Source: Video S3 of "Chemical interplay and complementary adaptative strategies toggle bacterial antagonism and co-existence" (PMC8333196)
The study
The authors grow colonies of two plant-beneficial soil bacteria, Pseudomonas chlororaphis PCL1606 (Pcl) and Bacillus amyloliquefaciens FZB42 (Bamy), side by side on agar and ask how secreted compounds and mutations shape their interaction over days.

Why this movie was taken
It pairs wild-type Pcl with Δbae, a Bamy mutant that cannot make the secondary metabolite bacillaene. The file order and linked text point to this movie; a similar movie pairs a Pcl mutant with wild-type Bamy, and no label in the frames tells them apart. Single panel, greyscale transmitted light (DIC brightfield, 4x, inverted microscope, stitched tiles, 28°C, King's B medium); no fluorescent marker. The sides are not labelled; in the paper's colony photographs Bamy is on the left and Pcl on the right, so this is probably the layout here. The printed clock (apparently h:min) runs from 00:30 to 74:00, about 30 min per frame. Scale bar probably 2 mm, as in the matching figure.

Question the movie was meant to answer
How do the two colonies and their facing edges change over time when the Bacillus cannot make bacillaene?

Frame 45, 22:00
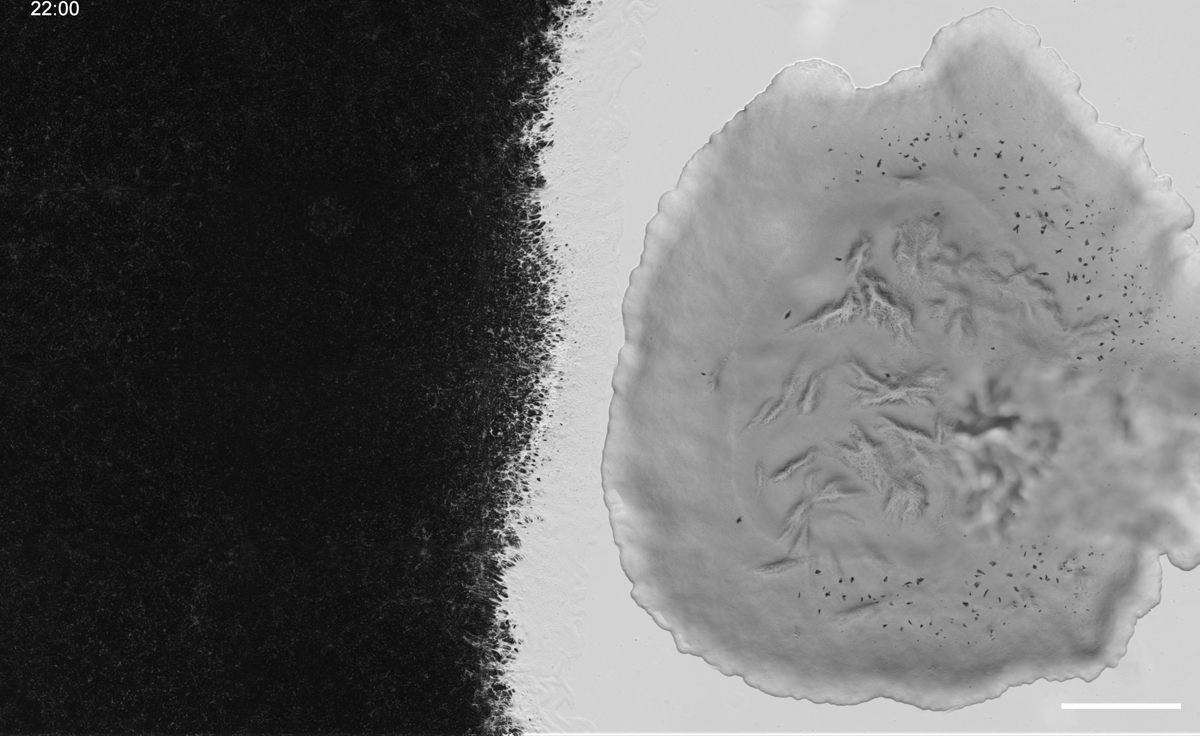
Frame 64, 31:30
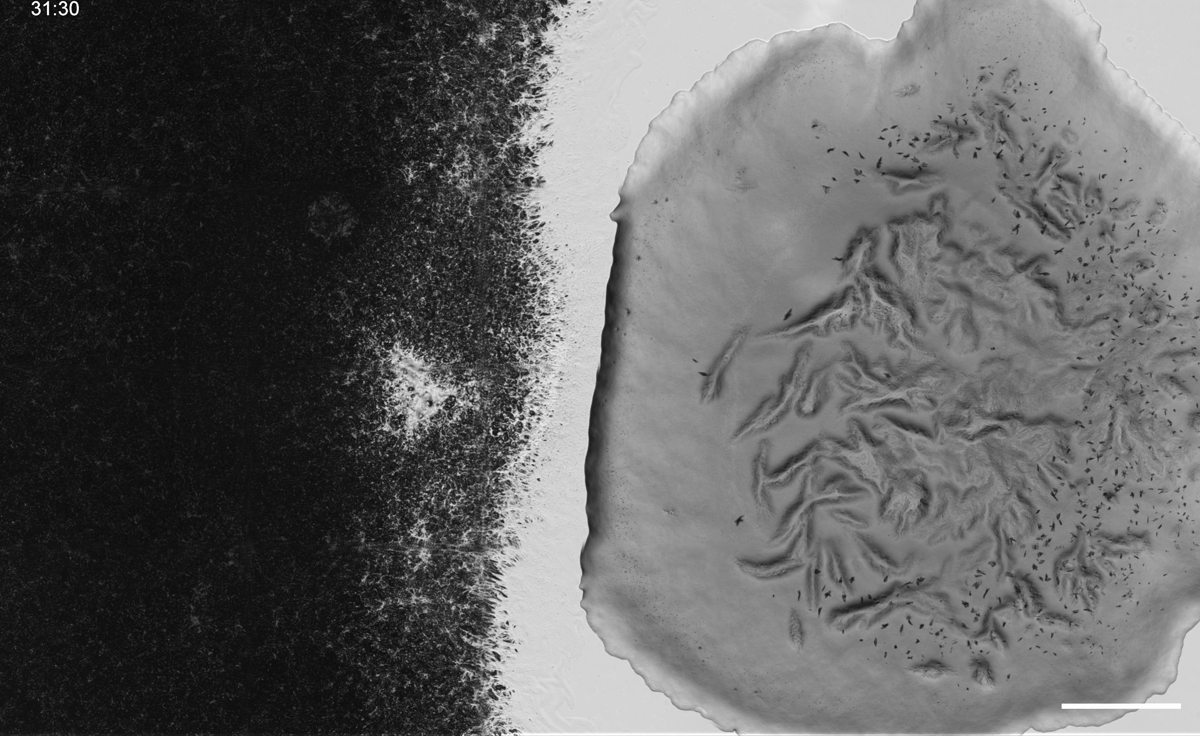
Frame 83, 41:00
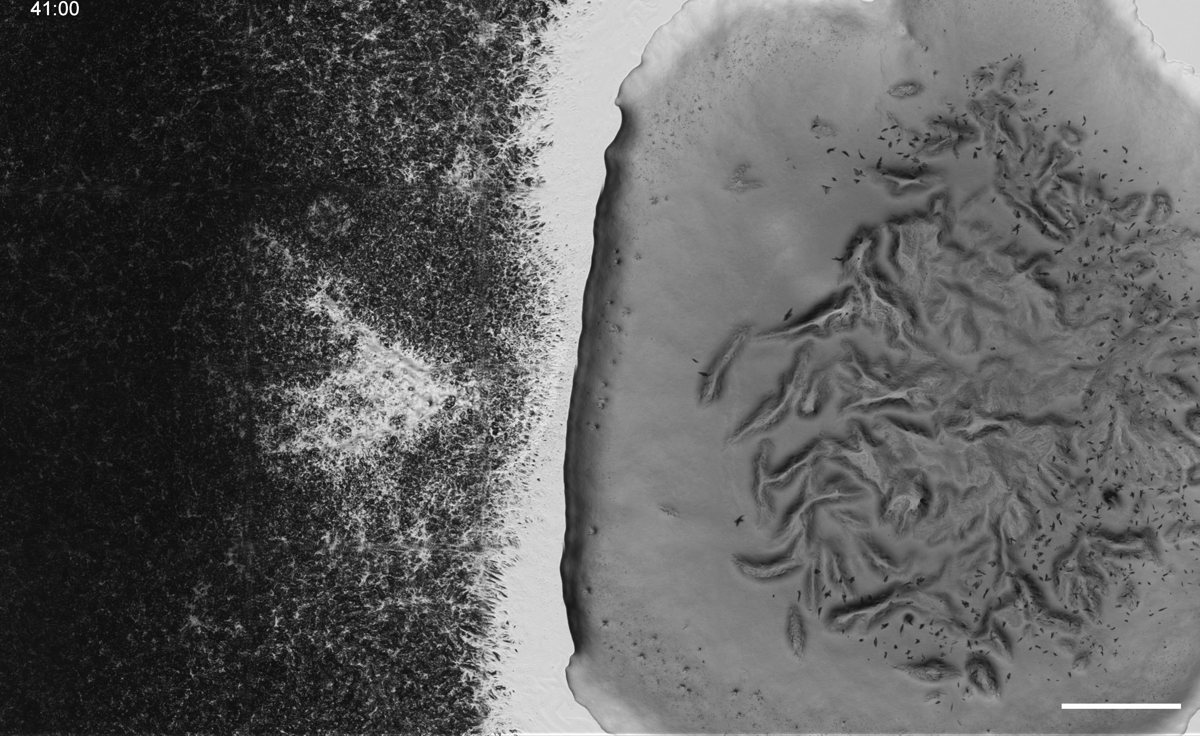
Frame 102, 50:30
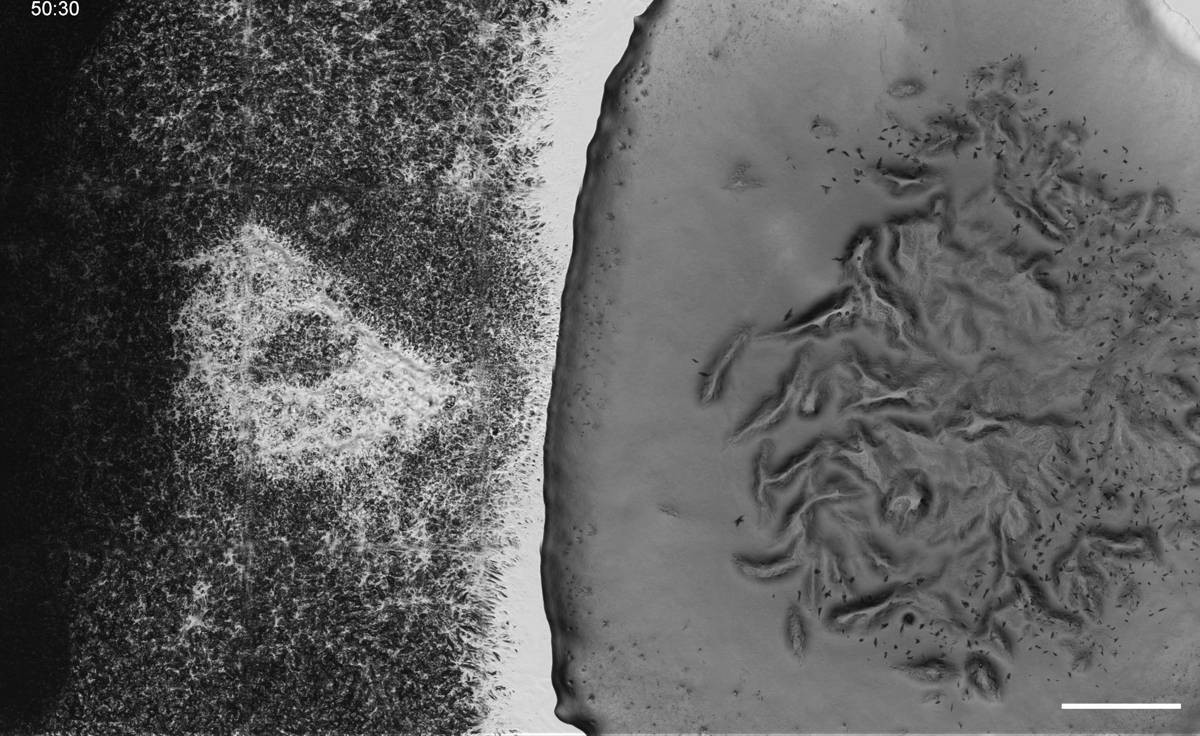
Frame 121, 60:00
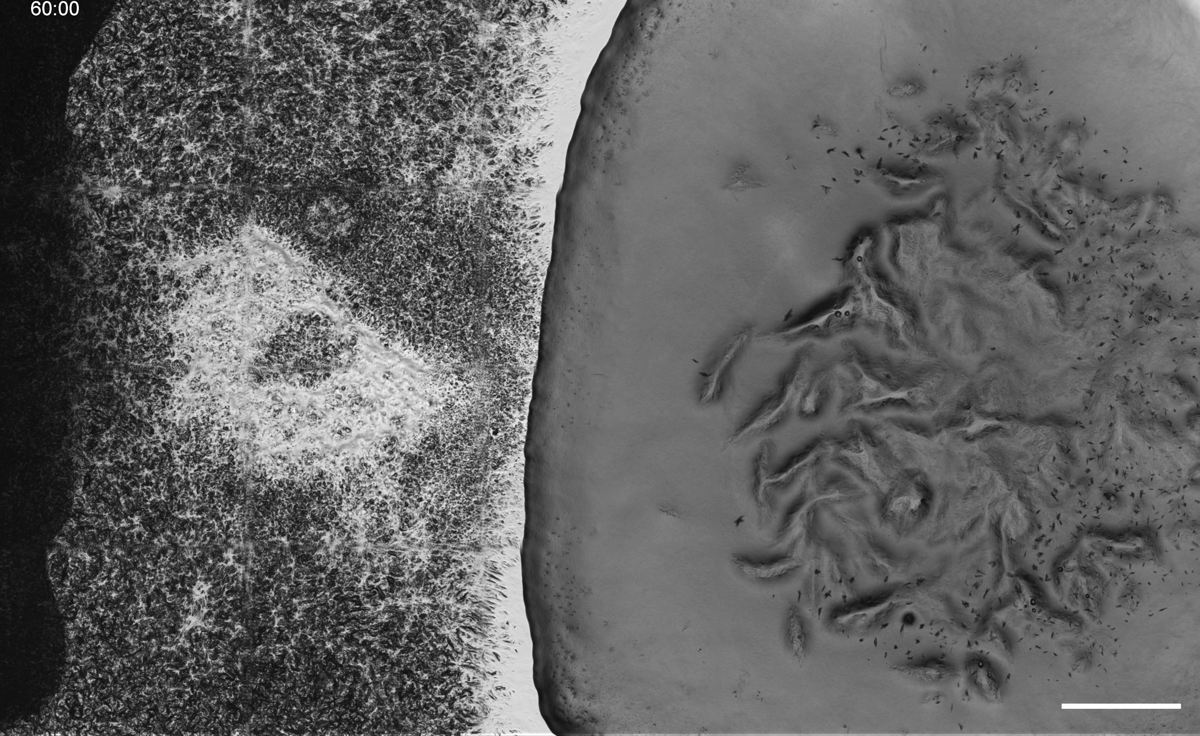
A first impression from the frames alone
The clearing starts at one point and widens into a wedge with a straight, frozen flank as the front advances. Seen: complete loss starts at one place at about 23:30 and then widens mainly away from Pseudomonas, keeping pace with the front. One flank extends as an almost straight line about 4 mm long (if the bar is 2 mm), and once formed it barely moves. The growth across it, closer to Pseudomonas than much of the clearing, remains dense and fine-grained. Distance from the neighbour therefore cannot explain how much is lost. Inference: whether growth is fully or partly lost seems decided as the front passes and then fixed, as in a sector carried by a moving front. Candidates are a self-propagating agent (induced prophage, bacteriocin or autolysin relay), a founder lineage with different tolerance, or a line in the dried inoculum. A few tile seams cross the area, but they run along the image axes, whereas this flank is oblique.

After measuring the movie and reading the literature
Early growth patches partly foretell where Bacillus disappears
A thinning front crosses the whole Bacillus colony beside Pseudomonas, but how much is lost differs sharply between patches, and in four of four movies part of that map was already visible when the spot first turned opaque, about a day earlier in the main movie.

What cannot be tested comes first: these greyscale movies show neither death, biomass, lineage nor chemistry, and there is no second delta-bae movie.

The clearing is real. In the bacillaene-less Bacillus colony, near-complete loss begins near one point at frames 48-52 and widens away from Pseudomonas. One side is an oblique flank about 3.9 mm long that barely moves once formed. Drift is at most 0.2 px, and the paper prints the same shape in Figure 3C. At equal distance from Pseudomonas, tissue below the flank ends at intensity 168-197 and above it at 77-100 (x 260-420). Distance alone cannot set the depth of loss. The flank is seen in 1 of 4 antagonistic movies.

The proposed relay confined to the clearing is not supported. First thinning passes below and just above the flank a few frames apart and crosses growth outside the drop too; its timing follows distance (95% of variance). One front runs everywhere; what differs is how deep the loss goes.

Was depth set early? Partly. The dried drop shows nothing at the flank (frames 2-8). At clock 05:00-05:30, as the spot turns opaque unevenly, a border appears 7.5-9.2 px on average from the future flank, closer than any of 137 rotated or mirrored controls and 99.3% or more of random lines. Against this, the match is mainly on the Pseudomonas-near half, and the early step is not unusually large. Across the spot, early opacity predicts final loss (partial rho about 0.4) but not thinning time (about -0.1). It is a weak classifier (AUC 0.59), and a stronger early edge left no trace. The island inside the clearing was an early dense patch.

The relation between early opacity and late loss holds in 4 of 4 antagonistic movies, more strongly in the other three (wild type, FusA mutant, glpK mutant), where islands persist at founder clumps. With the non-inhibiting GacS mutant the core never clears (1 of 1), which suggests, but does not prove, that antagonism is needed.

Leftover mass, a protective state and lineage borders remain open. The paper reports an inner wave of death for wild type; I found no comment on patches. Colony lysis at a distance and outcomes set by founder placement are known, so this is a new case of a known kind. What is left as new is that the early opacity map partly predicts how much is lost. Next: printed founder density, mixed fluorescent founders, viability stain across the flank.

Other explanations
1. Self-propagating agent (phage, bacteriocin, autolysin relay) confined to the clearing, about 6%. For: one visible start, roughly constant speed, sharp border. Against: thinning is colony-wide and passes both sides; the border predates the front by ~18 h on the clock. A colony-wide relay is not excluded.
2. Founder lineages with different heritable tolerance, about 10%. For: sharp stable border, and an early border position. Against: hundreds of microcolonies seeded the spot, so one clone filling half of it is unlikely. Not testable without markers.
3. A line left by the dried drop, about 10%. For: small clumps lie on the flank, and the right half of the border is already at its final place by frame 9-10. Against: no step or matching edge in frames 2-8; the left half is not preformed.
4. Imaging artefact, under 3%. Against: oblique flank, drift at most 0.2 px, the same clearing printed in Figure 3C.
5. Distance from Pcl alone: rejected for depth of loss, although it explains the timing.

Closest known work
Nearest opened: PMC4672918 (keyword passages): Streptomyces Mg1 lyses B. subtilis colonies at a distance, as a translucent patch on an opaque colony. Same kind of clearing; different attacker, and no link to early growth in the passages read.
PMC9122948 (keyword passages): founder-cell positions decide layout and outcome in B. subtilis colony biofilms. Same idea; but a race for space between mixed strains, not loss from a distant neighbour, which it leaves to future work.
PMC8333196 (source, opened): same movie, inner death wave in wild type; no patch predictor found.
PMC5180123 (keyword passages): Pseudomonas inhibitor shapes a B. cereus edge; no inner clearing described in them.
Not opened (search openings only): PMC7831100, inoculum effect with a density threshold; PMC6478825, matrix shields B. subtilis from this Pcl strain.
Left as new: the early opacity map of the attacked colony partly predicts depth of loss, not timing, when a neighbour's front arrives.

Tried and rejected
Went against the reading: founder darkness in frames 2-4 predicts nothing (0.03, -0.06) and frame 5 is opposite (-0.30); frames 6-10 weak (0.10-0.28). Early flank step size exceeded by 7-11% of random lines. Flank position: no match in frames 2-8; left three slices not special in frames 2-11. Step in frame 10 matches the flank only on the right side and near the clump. AUC only 0.59; strongest early edge is not the flank. Straight wedge not found in other movies; their fronts are curved with islands at clumps.
Guessing a straight chord with no early image would give the same mean miss (7.5 px) as frame 12, so the early border fixes the flank's place, not its fine shape.
Corrected errors: first bar reading of 200 px (119 px); a script failure in a check, rerun in checks.

